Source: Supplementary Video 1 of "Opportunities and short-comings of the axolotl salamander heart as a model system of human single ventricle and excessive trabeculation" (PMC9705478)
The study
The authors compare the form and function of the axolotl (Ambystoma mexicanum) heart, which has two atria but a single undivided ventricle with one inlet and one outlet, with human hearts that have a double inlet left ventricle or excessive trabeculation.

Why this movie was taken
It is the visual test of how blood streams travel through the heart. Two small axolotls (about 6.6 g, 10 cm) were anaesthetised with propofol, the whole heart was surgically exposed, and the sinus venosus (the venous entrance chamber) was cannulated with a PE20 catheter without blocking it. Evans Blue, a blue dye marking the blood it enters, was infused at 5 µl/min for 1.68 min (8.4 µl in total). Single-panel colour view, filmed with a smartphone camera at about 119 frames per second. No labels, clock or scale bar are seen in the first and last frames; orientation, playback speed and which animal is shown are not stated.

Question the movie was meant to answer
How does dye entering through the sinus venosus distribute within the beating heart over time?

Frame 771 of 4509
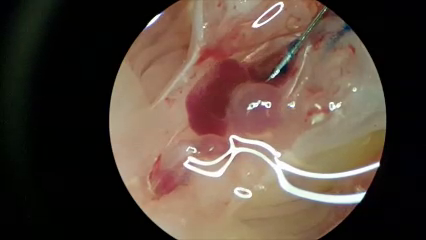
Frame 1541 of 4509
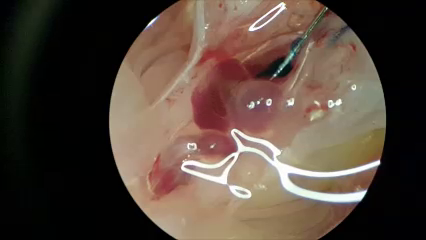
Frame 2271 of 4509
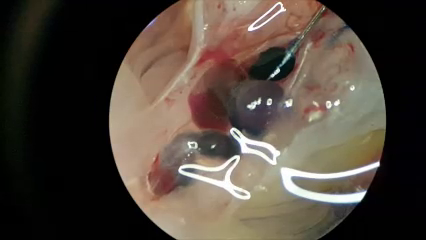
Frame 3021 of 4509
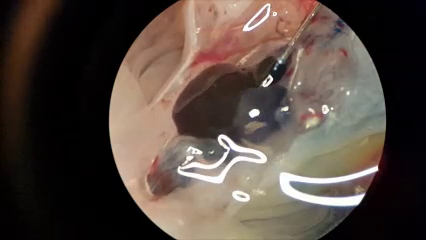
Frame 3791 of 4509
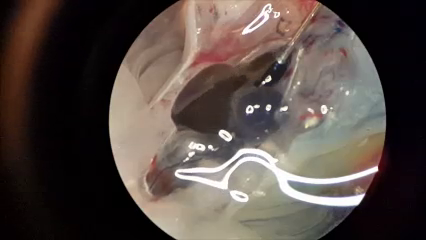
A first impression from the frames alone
Less dyed blood leaves first, although the ventricle nearest the exit is the most dyed. Seen in frames (notes): in the first-pass beats the outflow tract starts each ejection maroon and turns grey-black later in the same ejection. This barely occurs before dye or after equilibration. The visible ventricular corner beside the outflow is the darkest part of the chamber in these beats (frames 2058 and 2186), so simple emptying from the nearest visible blood should send dark blood out first. Inference: less dyed, probably left atrial, blood may lie deep or close to the true exit, or trabecular spaces on the outflow side may empty late. Established knowledge: an undivided ventricle can keep streams partly apart, and the axolotl account cited in the summary describes the opposite order, with oxygen-poor blood leaving first.

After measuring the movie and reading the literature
Axolotl heart's outflow changes dye colour mid-beat
While dye was first spreading through one living axolotl heart, the blood in its outflow was less dyed early in each beat than later in that beat, in all 12 beats that could be tested, apart from a possibly dyed first trace whose source is unknown.

What cannot be tested comes first: there is one movie and one animal, no pulmonary-vein dye run, and no view of depth. The order of colours is therefore seen; its cause is not.

The axolotl ventricle receives blood from two atria and empties through one outlet, the conus. Dye enters on the venous side. I measured red over green optical density, an index that depends little on filling. In 12 of 12 testable beats of frames 1850-2340 the mid conus was less dyed early than late (mean +0.20; 11 above 0.10). Before dye this held in 7 of 24 and 9 of 24 beats, with means near zero; at plateau in 19 of 41, mean 0.001. Five of five depth-matched pairs in 2030-2340 gave +0.26. The colour resets each beat, 0.73 to 1.02 and then 0.73 to 1.08, and late blood on average exceeds the next beat's early blood.

One control is less clean. In the proximal conus 38 of 41 plateau beats still shift, by +0.05 against +0.17 in first pass, so a part there may be optical.

The corner beside the outflow is the most dyed ventricular patch in 4 of 4 end-diastolic frames, and in 0 of 28 before dye. The first reader asked why it does not leave first. Perhaps some does: 8 of 8 onset samples are darker than the early phase. Yet 21 of 22 plateau samples show a weaker version, and a next-frame comparison finds no excess. Residual blood or thin-layer colour remains as likely.

What is the less dyed blood? One atrial lobe, probably left, stays redder. Early conus blood is much more dyed than that lobe, so it is at most a mixture. The contrast peaks when the atria differ modestly and shrinks when they differ most, which favours older blood being washed out; but it does not significantly follow the wash-in rate either. A left-atrial stream is possible, not shown.

The source paper says dye did not mix completely and plots unequal delivery to gill arches once per cycle. Its two GIFs show MRI. In the passages I read it gives no order within a beat. Related papers opened describe streaming or spiral-valve anatomy. Older physiology may hold the order already. What is left as new is a controlled, within-beat colour order in this one anaesthetised, open-chest animal: a new detail of a known kind.

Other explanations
1. Depth, wall scattering or exposure artefact as whole cause: 5%. Against: controls and 5 of 5 depth-matched pairs. For: small proximal plateau shift, 38 of 41, so part of the proximal value (about 0.05 of 0.17) may be optical.
2. Beat-to-beat dye rise as sole cause: below 5%. Late blood exceeds the next beat's early blood on average.
3. Pure left-atrial stream leaving first: about 10%; early blood is too dyed.
4. Older residual ventricular blood leaving first as the main cause: about 35%, within the broader mixing explanation. For: contrast peaks early and fades while the atria still differ. Against: correlation with the wash-in rate is weak (rho 0.24, p 0.19).
5. Dark corner empties late, as the first reader proposed: untested; ventricular maps do not resolve emptying order.
6. Onset darkness is conus residue or thin-layer colour: about 55%. For: 21 of 22 plateau samples show a smaller onset excess in mid conus. Against: first-pass excess is larger and survives baseline subtraction.
7. Only the near-surface channel of the conus is seen, and twisting around the spiral valve changes which channel is in view: about 15%, not testable in one view.

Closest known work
Nearest: PMC9705478 (opened), the source. Same: incomplete mixing in this movie, and arch-selective delivery by ultrasound. Left as new: the measured early/late colour order inside single beats, with pre-dye and plateau controls.
PMC5708724 (opened at passages): says frog right-atrial blood stays right and is directed to the conus by alignment with its base. Same: streaming in one ventricle. Differs: human post-mortem study quoting frog work, no ejection order measured.
PMC9604109 (opened at passages): spiral fold makes two outflow channels; anatomy only.
PMC6162483 (opened at passages): reduced septation in lungless amphibians; no ejection order.
Older amphibian physiology cited by the authors was not available to me and may already describe ejection order. That frogs eject sequentially is a textbook idea, not checked here.

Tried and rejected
Raw darkness (depends on filling), replaced by the index. Rising dye as sole cause. Empty-conus stain as whole cause. Tracing which ventricular patch empties first: failed, too few frames per phase and glare. Contrast proportional to atrial gap: not so. Contrast following wash-in rate: not significant (rho 0.24, p 0.19). Pure left-atrial origin of early blood: rejected as sole source. Onset excess by next-frame comparison: no excess over plateau; by interpolated early samples: excess +0.08 to +0.12. Searches for amphibian ejection order: no direct match.

